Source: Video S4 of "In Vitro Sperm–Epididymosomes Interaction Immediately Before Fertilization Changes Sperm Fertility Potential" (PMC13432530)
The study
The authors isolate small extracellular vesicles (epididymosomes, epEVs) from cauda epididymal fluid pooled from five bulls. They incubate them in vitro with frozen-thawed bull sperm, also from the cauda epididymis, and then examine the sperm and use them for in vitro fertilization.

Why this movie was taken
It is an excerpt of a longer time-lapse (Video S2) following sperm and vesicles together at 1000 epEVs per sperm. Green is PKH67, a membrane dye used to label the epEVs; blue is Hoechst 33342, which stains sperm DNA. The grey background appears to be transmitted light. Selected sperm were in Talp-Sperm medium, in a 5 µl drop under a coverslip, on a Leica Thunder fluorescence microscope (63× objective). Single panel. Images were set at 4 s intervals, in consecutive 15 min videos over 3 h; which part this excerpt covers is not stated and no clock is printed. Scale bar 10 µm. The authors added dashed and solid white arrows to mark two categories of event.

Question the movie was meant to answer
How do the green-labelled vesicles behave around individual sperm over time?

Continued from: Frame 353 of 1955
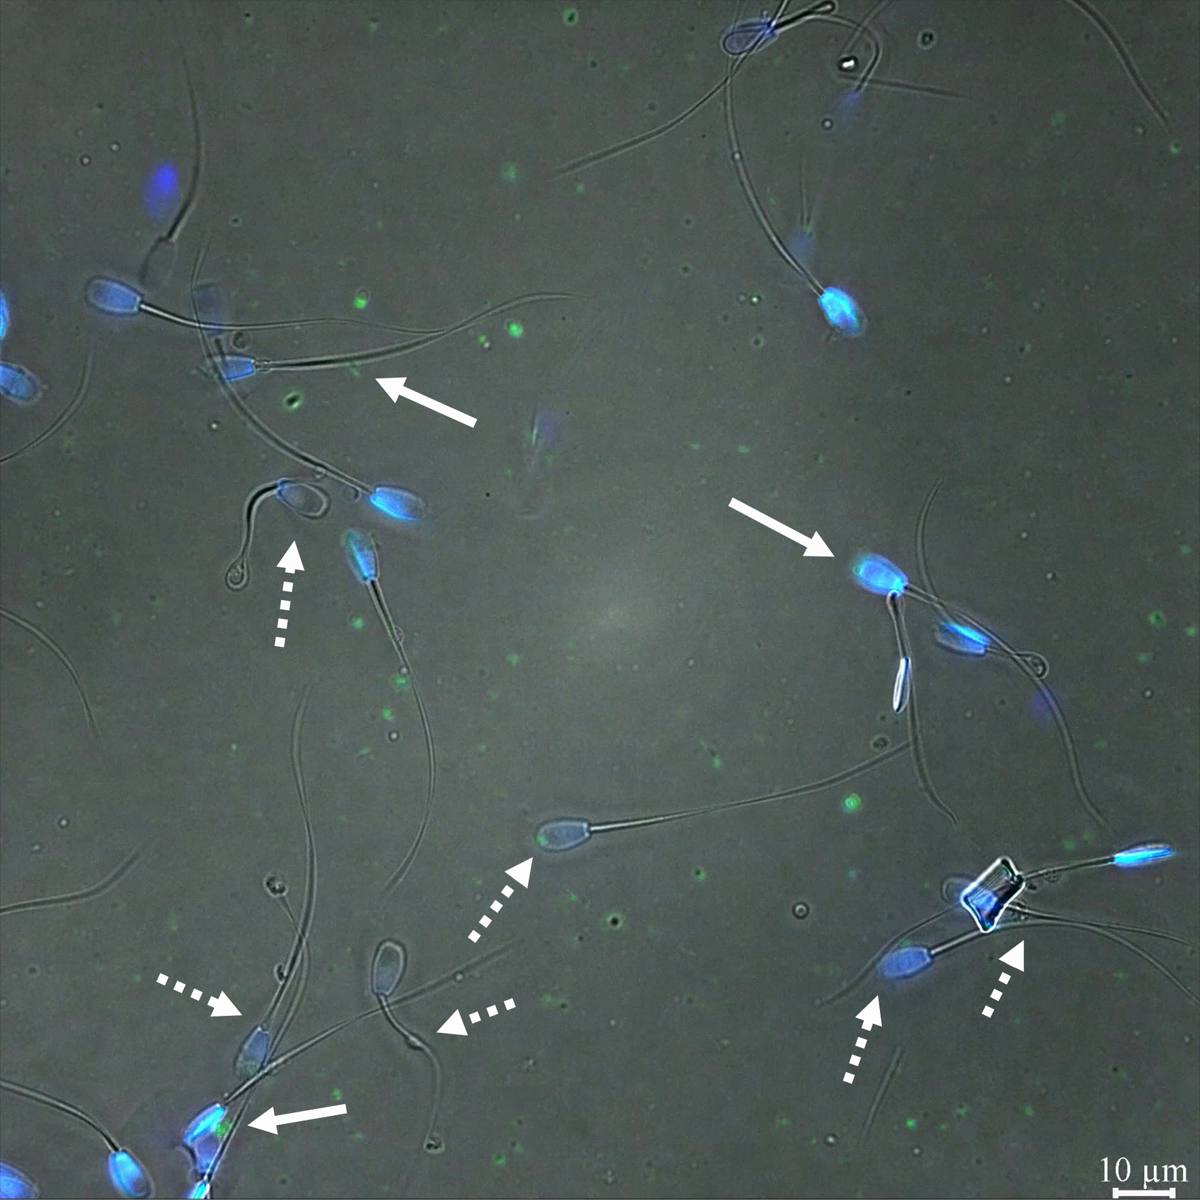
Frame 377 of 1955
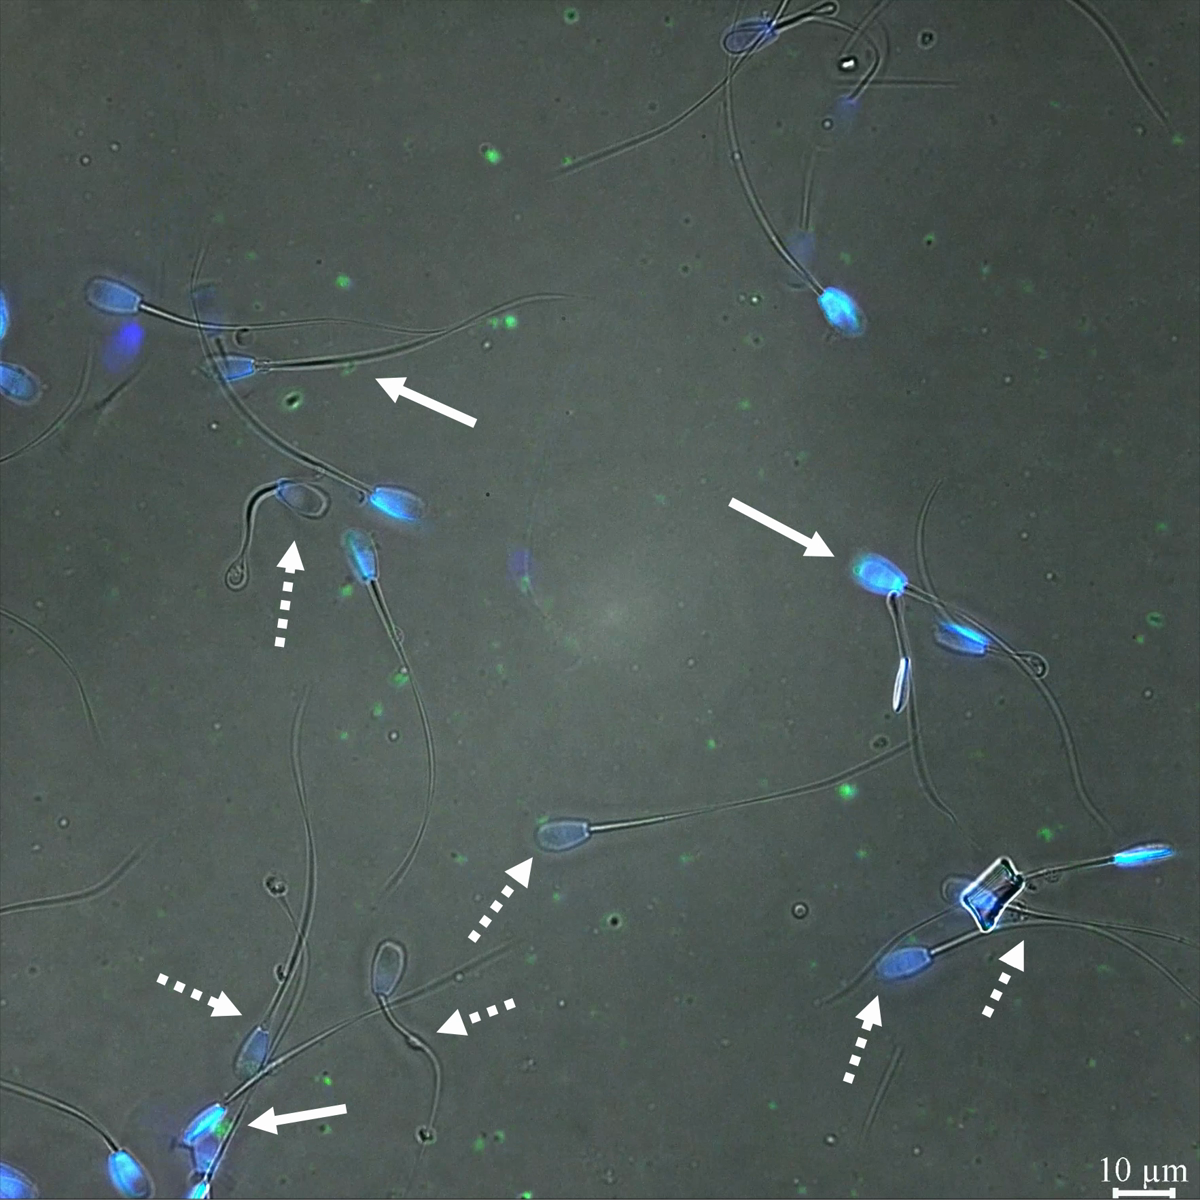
PKH67-labelled vesicle material keeps drifting with the fluid while two free sperm follow faster courses of their own. About 70 µm apart, both travel head-first and cover roughly 23 and 25 µm, opposite to the in-focus puncta. If each new image is 4 s apart, that is about 3 µm/s, some ten times the pace of those puncta. Frozen-thawed bull sperm are classed as rapid above 50 µm/s curvilinear velocity (PMC10452253), so any swimming here is feeble in net progress, and this sampling would miss flagellar beats. Their nearly equal steps would also suit a current at another depth, so carriage is not excluded. One still has PKH67 near its blurred head, so the vesicle material probably travels bound to it.

In-focus free puncta drift only a few micrometres the other way. One comes alongside the neck of an unmarked sperm, and another reaches the distal flagellum of the solid-arrowed tail cell; neither is yet shown to bind. Label at the three solid-arrowed sites stays in place without visible spread, again supporting attachment but not membrane transfer.

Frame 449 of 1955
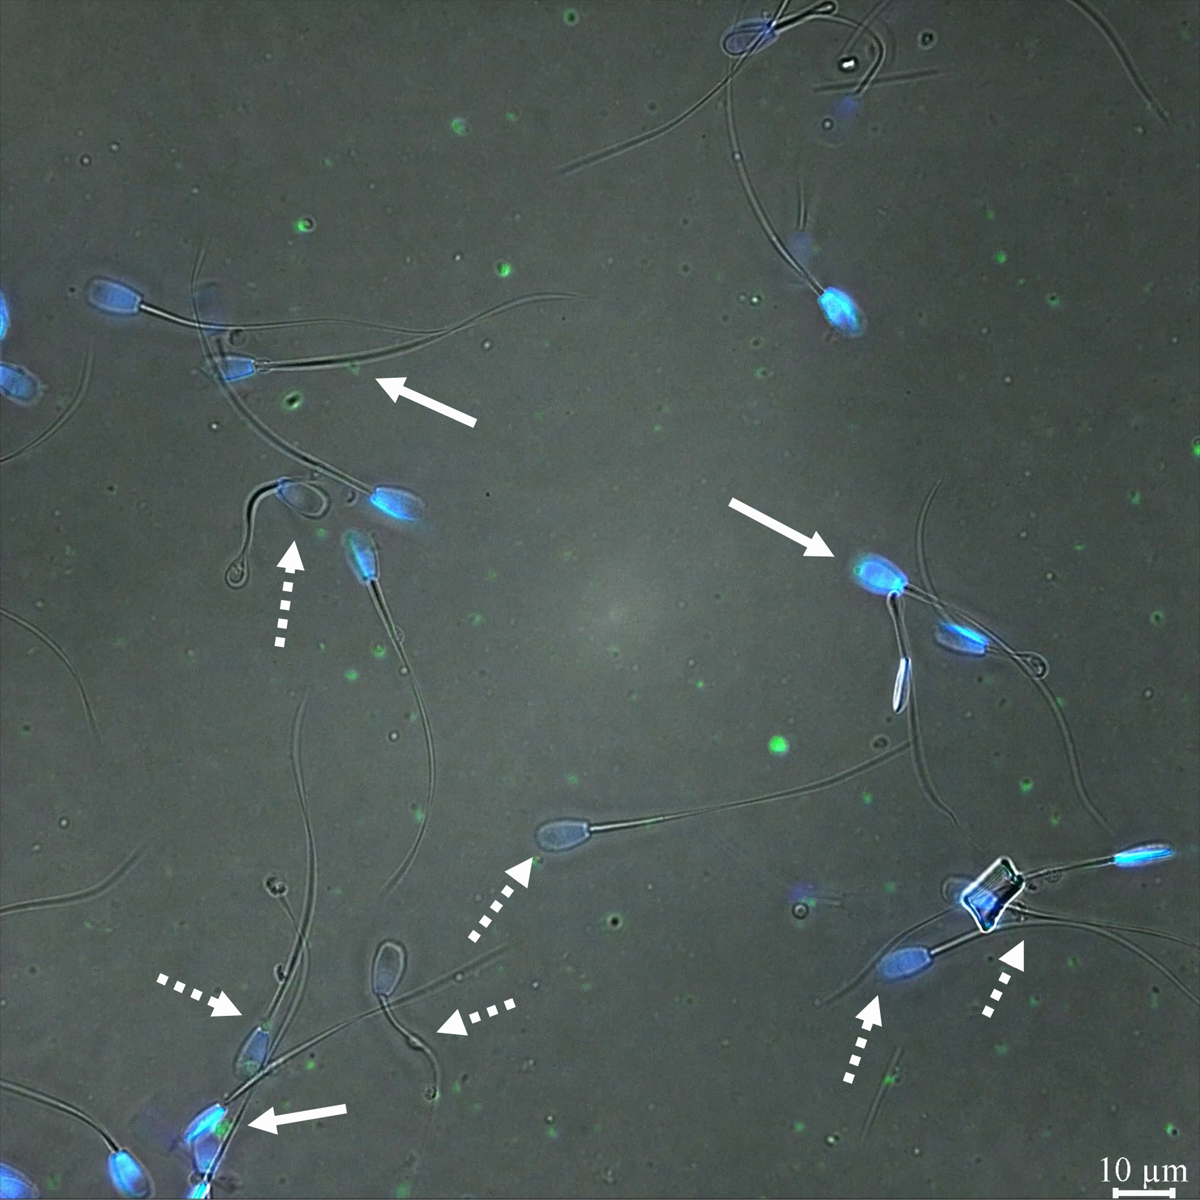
Neither of the two new PKH67 contacts led to capture. The punctum at the distal flagellum of the solid-arrowed tail cell crosses it and ends several micrometres beyond, and the one beside the unmarked sperm's neck drifts about 10 µm away. Proximity alone therefore rarely leads to retention. Label at the three solid-arrowed sites again stays put without visible spread, which fits stable attachment. The brightest free punctum drifts another 14 µm or so without meeting a sperm.

The free sperm now diverge: one leaves the field, while the other curves about 70 µm head-first and slows to roughly half its initial pace. In-focus puncta drift the same way in every part of the field, so no uneven flow is visible at their depth; feeble swimming explains the diverging, curving courses better than a shared current does. Label on the remaining one is too faint and blurred to confirm. The bent, dashed-arrowed flagellum holds its curve: its far end only fades from focus as round, mostly unlabelled particles drift past it.

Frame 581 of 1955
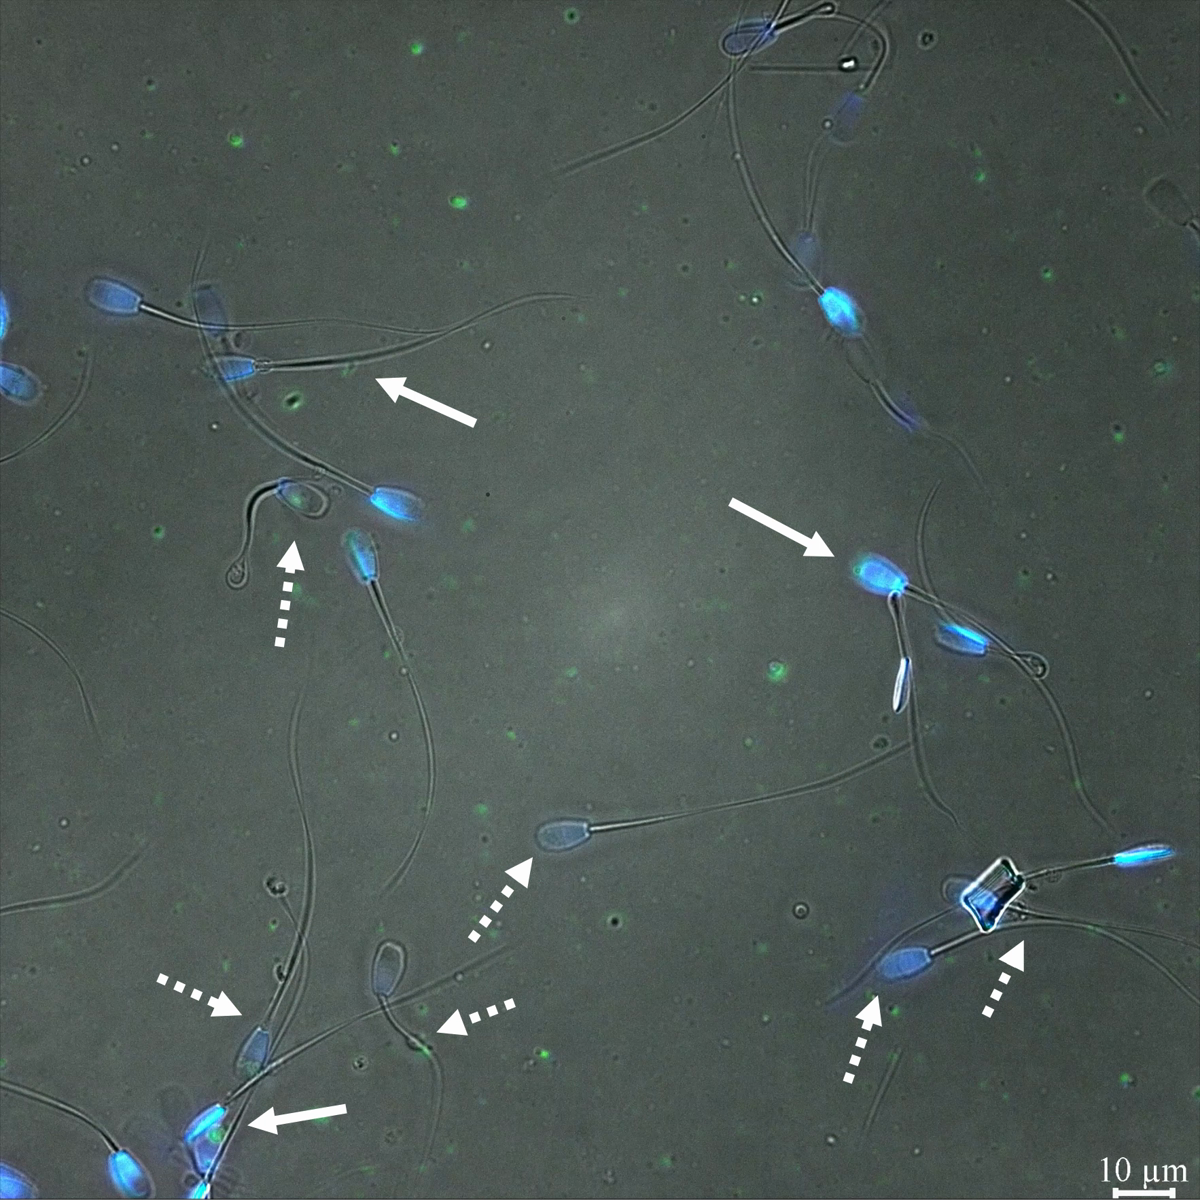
Flow keeps bringing PKH67-labelled material to sperm, but lasting attachment is still rare. New puncta now overlie the dashed-arrowed head with the hooked tail and lie at the bent flagellum of another dashed-arrowed cell. Both are only candidate contacts. The brightest free punctum drifts another 12 µm or so without meeting a sperm, then dims into a diffuse ring, more likely from leaving focus than losing dye. Label at the solid-arrowed heads persists, and a faint trace remains at the tail, again without visible spread.

Several free sperm pass through on different paths. The one followed earlier leaves at the field edge, with PKH67 still near its head. One image later a head-first sperm enters close by and crosses at about 15–20 µm per new image, without obvious label; it could be the same cell turning back, but its missing label makes that uncertain. Two deeply blurred nuclei are smeared to about 12 µm, roughly twice their usual length, within single exposures. Such varied, fast courses favour swimming over one shared current, though flow at other depths remains possible.

The bent flagellum keeps its shape, so nothing here shows it coiling or beating.

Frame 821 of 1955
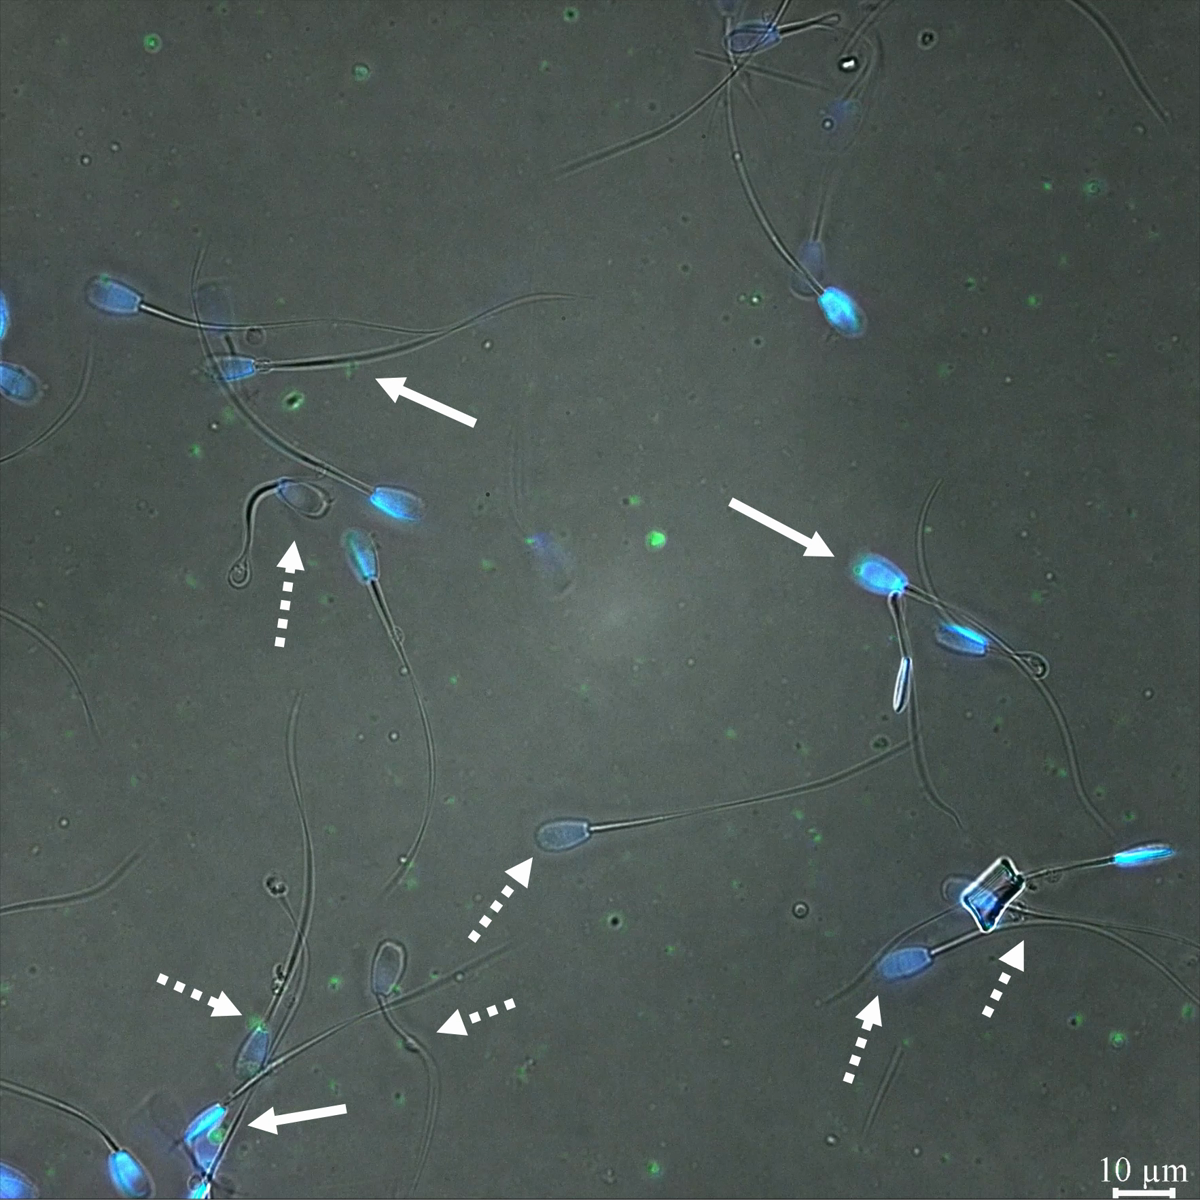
Most new sperm–vesicle encounters are again failing to become attachments. The PKH67 puncta over the hook-tailed dashed-arrowed head and at the other cell's bent flagellum have gone, with no obvious dye left behind. A punctum now overlies the base of the dashed-arrowed head next to the crowded heads; it is only a candidate, as it could still be passing. By contrast, label at both solid-arrowed heads holds its place without visible spread, and the tail keeps a faint trace: adhesion, not demonstrated fusion.

The brightest free punctum regains intensity, confirming that its earlier dimming was loss of focus rather than dye, and drifts about 30 µm without touching an in-focus sperm.

A blurred sperm bearing PKH67 near its head–neck junction enters head-first and sweeps along an arc of some 170 µm, slowing gradually to below 2 µm/s. Label travelling with it supports binding, though channel lag blurs the exact site. Another free sperm crosses the field at about 5 µm/s on an arc that bends the opposite way. Two head-first arcs of opposite turn, each several times faster than the in-focus puncta, point to slow swimming rather than carriage, although flow at another depth could contribute.

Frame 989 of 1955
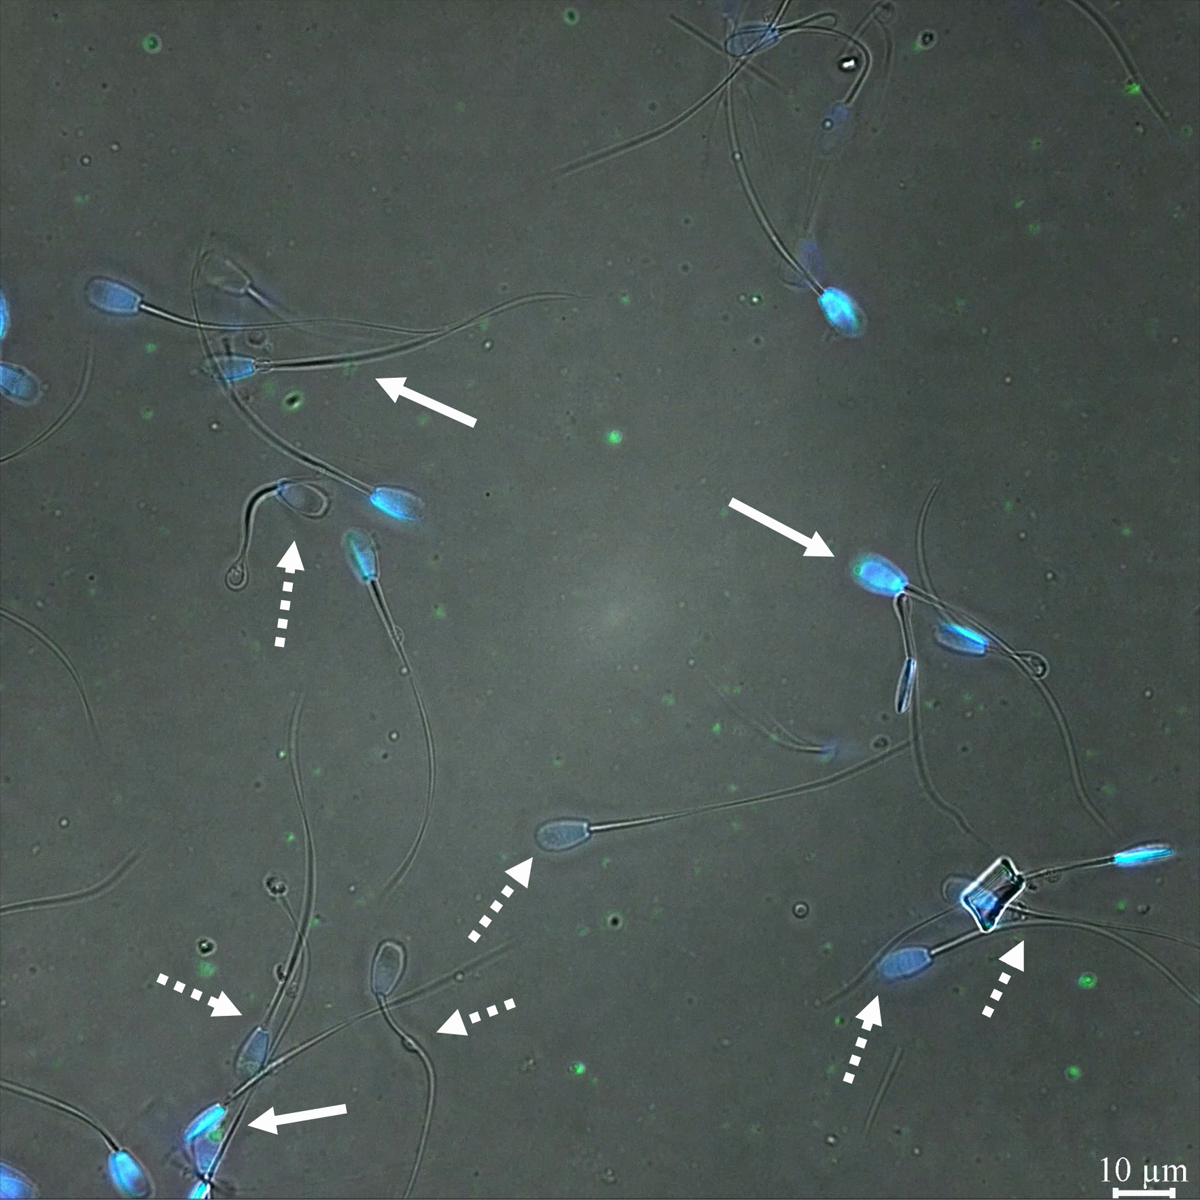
The dashed-arrowed sperm beside the crowded heads fails to keep its PKH67-labelled material: the punctum at its head base lingers early in the interval, then is gone, leaving no obvious label. This again supports dashed arrows as marks of reversible encounters. Label persists at both solid-arrowed heads, with a faint trace at the tail, and none visibly spreads, so durable adhesion remains better supported than fusion.

The brightest free punctum nearly stalls, then drifts about 19 µm without touching a sperm, so the local flow is not steady. Another punctum reaches an unmarked flagellum at upper right, a new candidate contact.

Two blurred sperm move head-first in diverging directions. The one carrying PKH67 curves about 60 µm and keeps the label at its neck for most of the interval; it dims only near the end, probably through defocus. The other crosses some 130 µm to reach the solid-arrowed tail group. Trailing flagella and separate curved paths, across puncta that drift slowly one way, favour weak swimming, though faster flow at another depth remains possible.

